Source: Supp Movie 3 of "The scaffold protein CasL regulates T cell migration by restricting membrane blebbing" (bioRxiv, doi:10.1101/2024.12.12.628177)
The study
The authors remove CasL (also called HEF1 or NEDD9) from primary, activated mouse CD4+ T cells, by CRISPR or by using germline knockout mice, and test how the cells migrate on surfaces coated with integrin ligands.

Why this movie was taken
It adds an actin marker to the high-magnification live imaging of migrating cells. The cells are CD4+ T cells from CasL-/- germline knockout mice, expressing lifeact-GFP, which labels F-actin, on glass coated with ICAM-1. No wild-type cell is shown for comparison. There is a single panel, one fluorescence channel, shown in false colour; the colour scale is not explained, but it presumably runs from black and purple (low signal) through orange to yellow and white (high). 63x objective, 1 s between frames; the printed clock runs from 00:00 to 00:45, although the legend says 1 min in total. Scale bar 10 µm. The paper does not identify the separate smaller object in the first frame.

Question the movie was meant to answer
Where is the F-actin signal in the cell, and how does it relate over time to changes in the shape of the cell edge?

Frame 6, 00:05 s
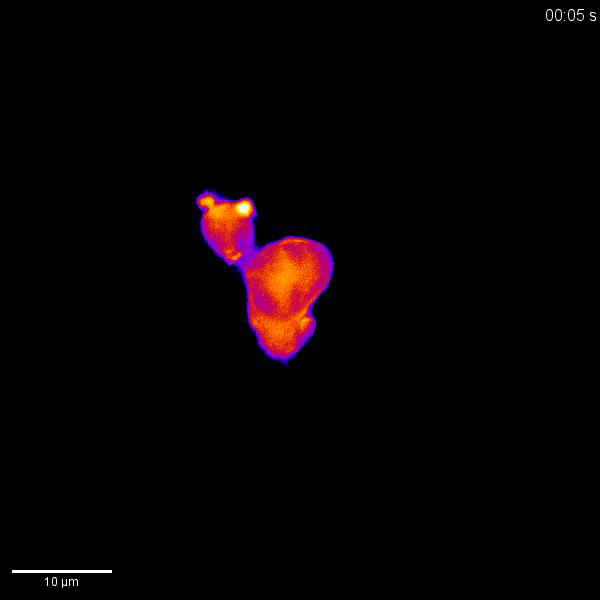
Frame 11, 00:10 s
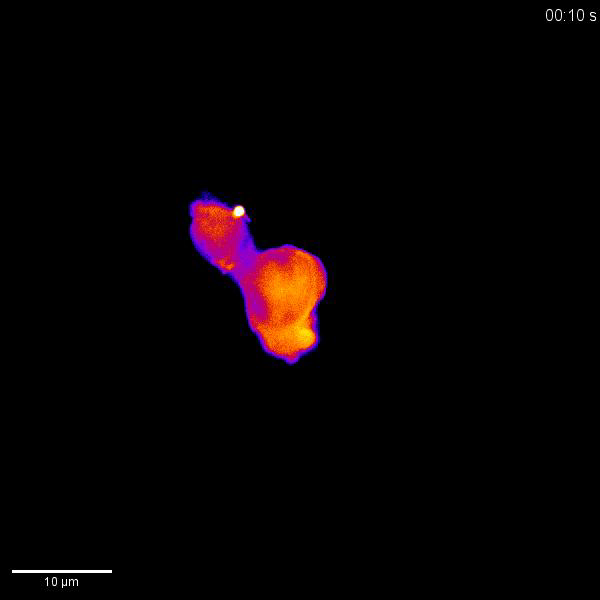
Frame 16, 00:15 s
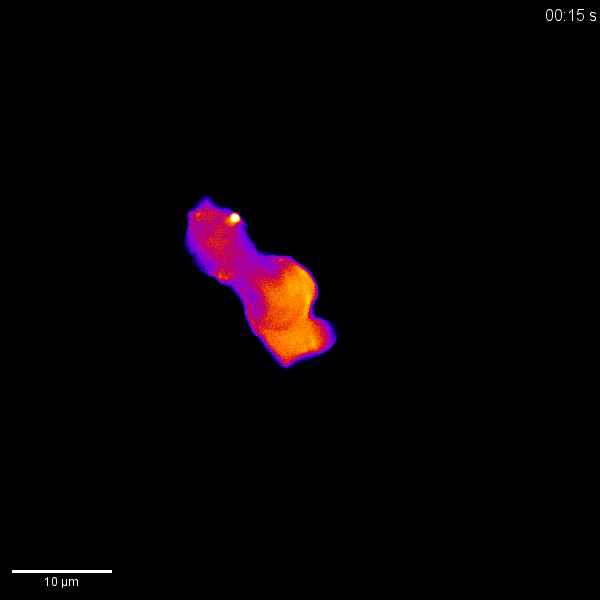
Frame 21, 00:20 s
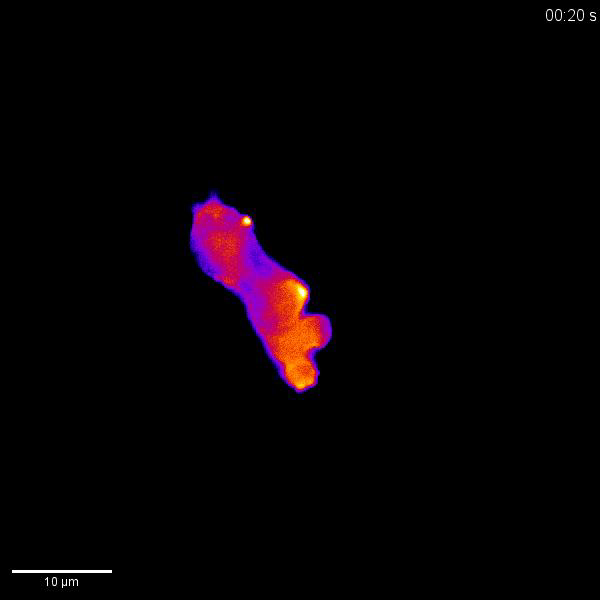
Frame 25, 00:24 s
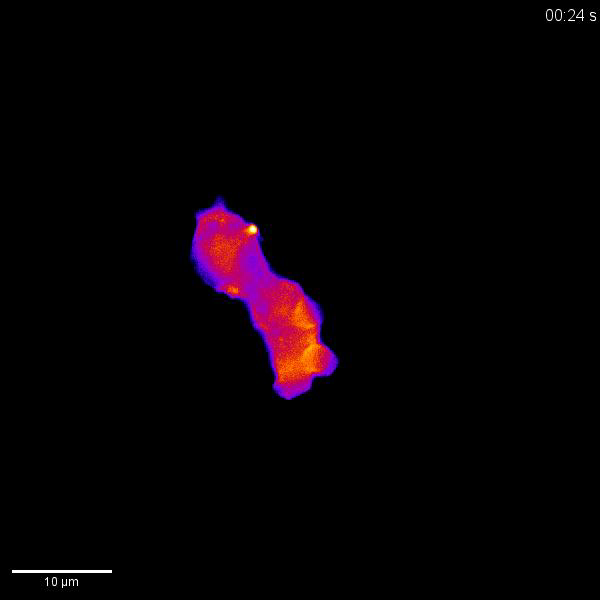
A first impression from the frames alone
F-actin builds up and then dissolves at a site just before a bleb opens there. Seen: the side bulge holds the body's brightest lifeact patch at about 9-12 s. The patch fades by 13-14 s, and a rounded, lifeact-poor bulge opens there by 15 s. The shoulder patch peaks at about 18-20 s, is weak or gone by 23 s, and the adjoining notch fills at 23-24 s. The tip is F-actin-bright at 20-21 s and gains a dim, angular margin by 23-24 s. Known: blebs can start where cortex ruptures or detaches from membrane. Inference: one cycle of contraction, cortex disassembly and bleb expansion may repeat at each site with a lag of a few seconds, so actin loss would predict where the edge fails. This reaches beyond the usual order of edge first and actin second. Limits: only three events in one cell. The shoulder bleb opens beside the patch, not exactly on it. Patch fading could also be a change in thickness.

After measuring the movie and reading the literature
Actin fading does not reliably predict cell blebs
In one moving T cell lacking CasL, all five fast membrane blisters opened dim and then gained actin signal, but only one of the five clearly followed the fading of a bright actin patch at the same spot, and two other bright patches faded with no blister.

The tests that would settle the cause cannot be run on this movie: there is no membrane marker, volume dye, myosin reporter or second lifeact cell. What follows is about five fast blebs in one cell.

A bleb is a blister of membrane that pops off the actin layer beneath it. The first reader proposed that, in this CasL-/- T cell, F-actin builds up and then dissolves at a spot just before a bleb opens there. I recovered a signal from the false colour and followed the edge.

The patches are real image features, but only one of five blebs clearly follows fading at its own site. At the side bulge the signal peaks at 216 in frame 13 and is about 20% lower when a bleb opens at frame 16; the body falls about 8%. Even here a dim fringe spreads before the fade. The shoulder patch fades, but the next bleb opens about 2 um away. At the tip the order is reversed: a dim bleb opens at frame 19 and fills by frames 21-22, as the paper's Fig 3B shows. Two other bright spots fade with no bleb.

Bleb sites had dimmed more than other edge when points are pooled (AUC 0.27), and the whole-body 4 s test gives p=0.042, but on the blebbing side the results are p=0.23 and 0.084. So few events cannot show that the effect is absent; they do not support prediction.

What does hold in all five is that the newly covered area is dim on opening and brighter 1 s later. That is ordinary blebbing (about 70%). Whether the membrane peels from a cortex that persists is inferred. Bands are visible by eye at old edges, and old-edge signal does not drop on opening in five of five. Against that, the strip stays dimmer than the interior in four of five, and at the frame 25 site it did fall beforehand. Early edge lifting and concave shape were also tested and gave mixed results. Thickness is a serious confounder.

The four other movies have no actin marker. The paper says blebs start without F-actin but not that patches fade first. Its drug data show that contractility matters. The nearest known work, Arp3-depleted T cells, shows membrane first and actin about 1 s later (PMC7028084); cortex gaps before blebs are known in Dictyostelium (PMC9037949), and actin enrichment at bleb sites in zebrafish germ cells (PMC7588466). What is left as new is one suggestive event.

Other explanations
1. Local cortex disassembly triggers each bleb (first reader).
- For: 1 of 5 events clearly (frame 16); AUC 0.27 for fall from the 7 s maximum; whole lower body 4 s change p=0.042; old-edge ratio falls before the frame 25 pop.
- Against: tip order reversed; shoulder site offset; blebbing-side tests p=0.23 and 0.084; old-edge ratio flat or rising before the other 4 pops. Two patches fade with no bleb: a right-side spot 250 (frame 39) to 190 (frame 43), and a left-notch spot 170 (frame 29) to 101 (frame 33), with local advance of 0.4 um/s or less. Fixed boxes may follow drift, but a check shows the right spot vanishing.
- About 12%.

2. Thickness or shape rather than F-actin.
- For: as projected area falls 116 to 90 um2 (frames 26-46), mean signal rises 96 to 150 while the sum changes only 112 to 135. Methods list a lamp-lit microscope and name no confocal unit.
- Against: the compact shoulder patch (246, body 116).
- As main cause of patch fading about 15%; it probably contributes.

3. Focus shift or bleaching. The sum dips about 10% and recovers, so not simple bleaching; the frame 9-10 jump also raises the body median. Sole cause about 3%.

4. Edge shape sets the site. Concave edge, as in PMC5532237: AUC 0.59, p=0.11 whole lower body, p=0.067 blebbing side. The frame 23 and 25 pops are at concave edge; the other three are not. Not shown, not excluded; it sets where, so it can coexist with the above.

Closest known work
- PMC7028084 (opened, passages read), nearest. Arp3-knockdown mouse T cells with Lifeact-GFP and an mCherry membrane marker: membrane first, F-actin about 1 s later. Same: mouse T cells, actin-poor bleb that then fills. Differs: other gene, membrane marker. Passages read do not test earlier patches.
- PMC9037949 (opened, passages read). Dictyostelium, LifeAct: cortex gaps seen before detachment at nucleation sites; myosin rises before nucleation. Same: local cortex loss before a bleb. Differs: amoeba under agarose; nucleation points visible in 109 of 142 blebs; gaps, not a fading bright patch.
- PMC7588466 (opened, passages read). Zebrafish germ cells: bleb sites correlate with actin enrichment (20 blebs, 4 cells), with proposed tearing of contractile cortex. Same: actin-rich region, then bleb. Differs: species, front-confined.
- PMC5532237 (abstract only). Bleb sites predicted from cell shape.

Left as new: one event (side, frame 16) in one CasL-/- T cell where a patch on an earlier protrusion fades over about 3 s before a bleb at that spot.

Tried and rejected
- Fade as predictor: pooled AUC 0.27 looks good, but points within a bleb are not independent; by event only frame 16 stands out.
- Fall over only 2 s: AUC 0.39, p=0.23-0.27.
- Earlier peak (peak/body): AUC 0.75 pooled; p=0.054 whole lower body, p=0.60 blebbing side.
- Lagged correlation: weak; no peak with actin leading.
- Edge fringe before pops as a general rule: AUC 0.50, p=0.48; positive only on the blebbing side.
- Distinct old-edge band as proof of peeling: ratio stays below 1 in 4 of 5.
- Concave edge as predictor: p=0.11 and 0.067.
- Colour tables inferno, plasma, gnuplot2, CMRmap, hot: poor fit.
- Positive control: the advance measure finds the tip bleb of Fig 3B (2.0 um).
- Limits: about ten tests, uncorrected; five events; one cell; lossy false colour; nearest-point edge tracking; no membrane or volume marker; no lifeact WT cell.

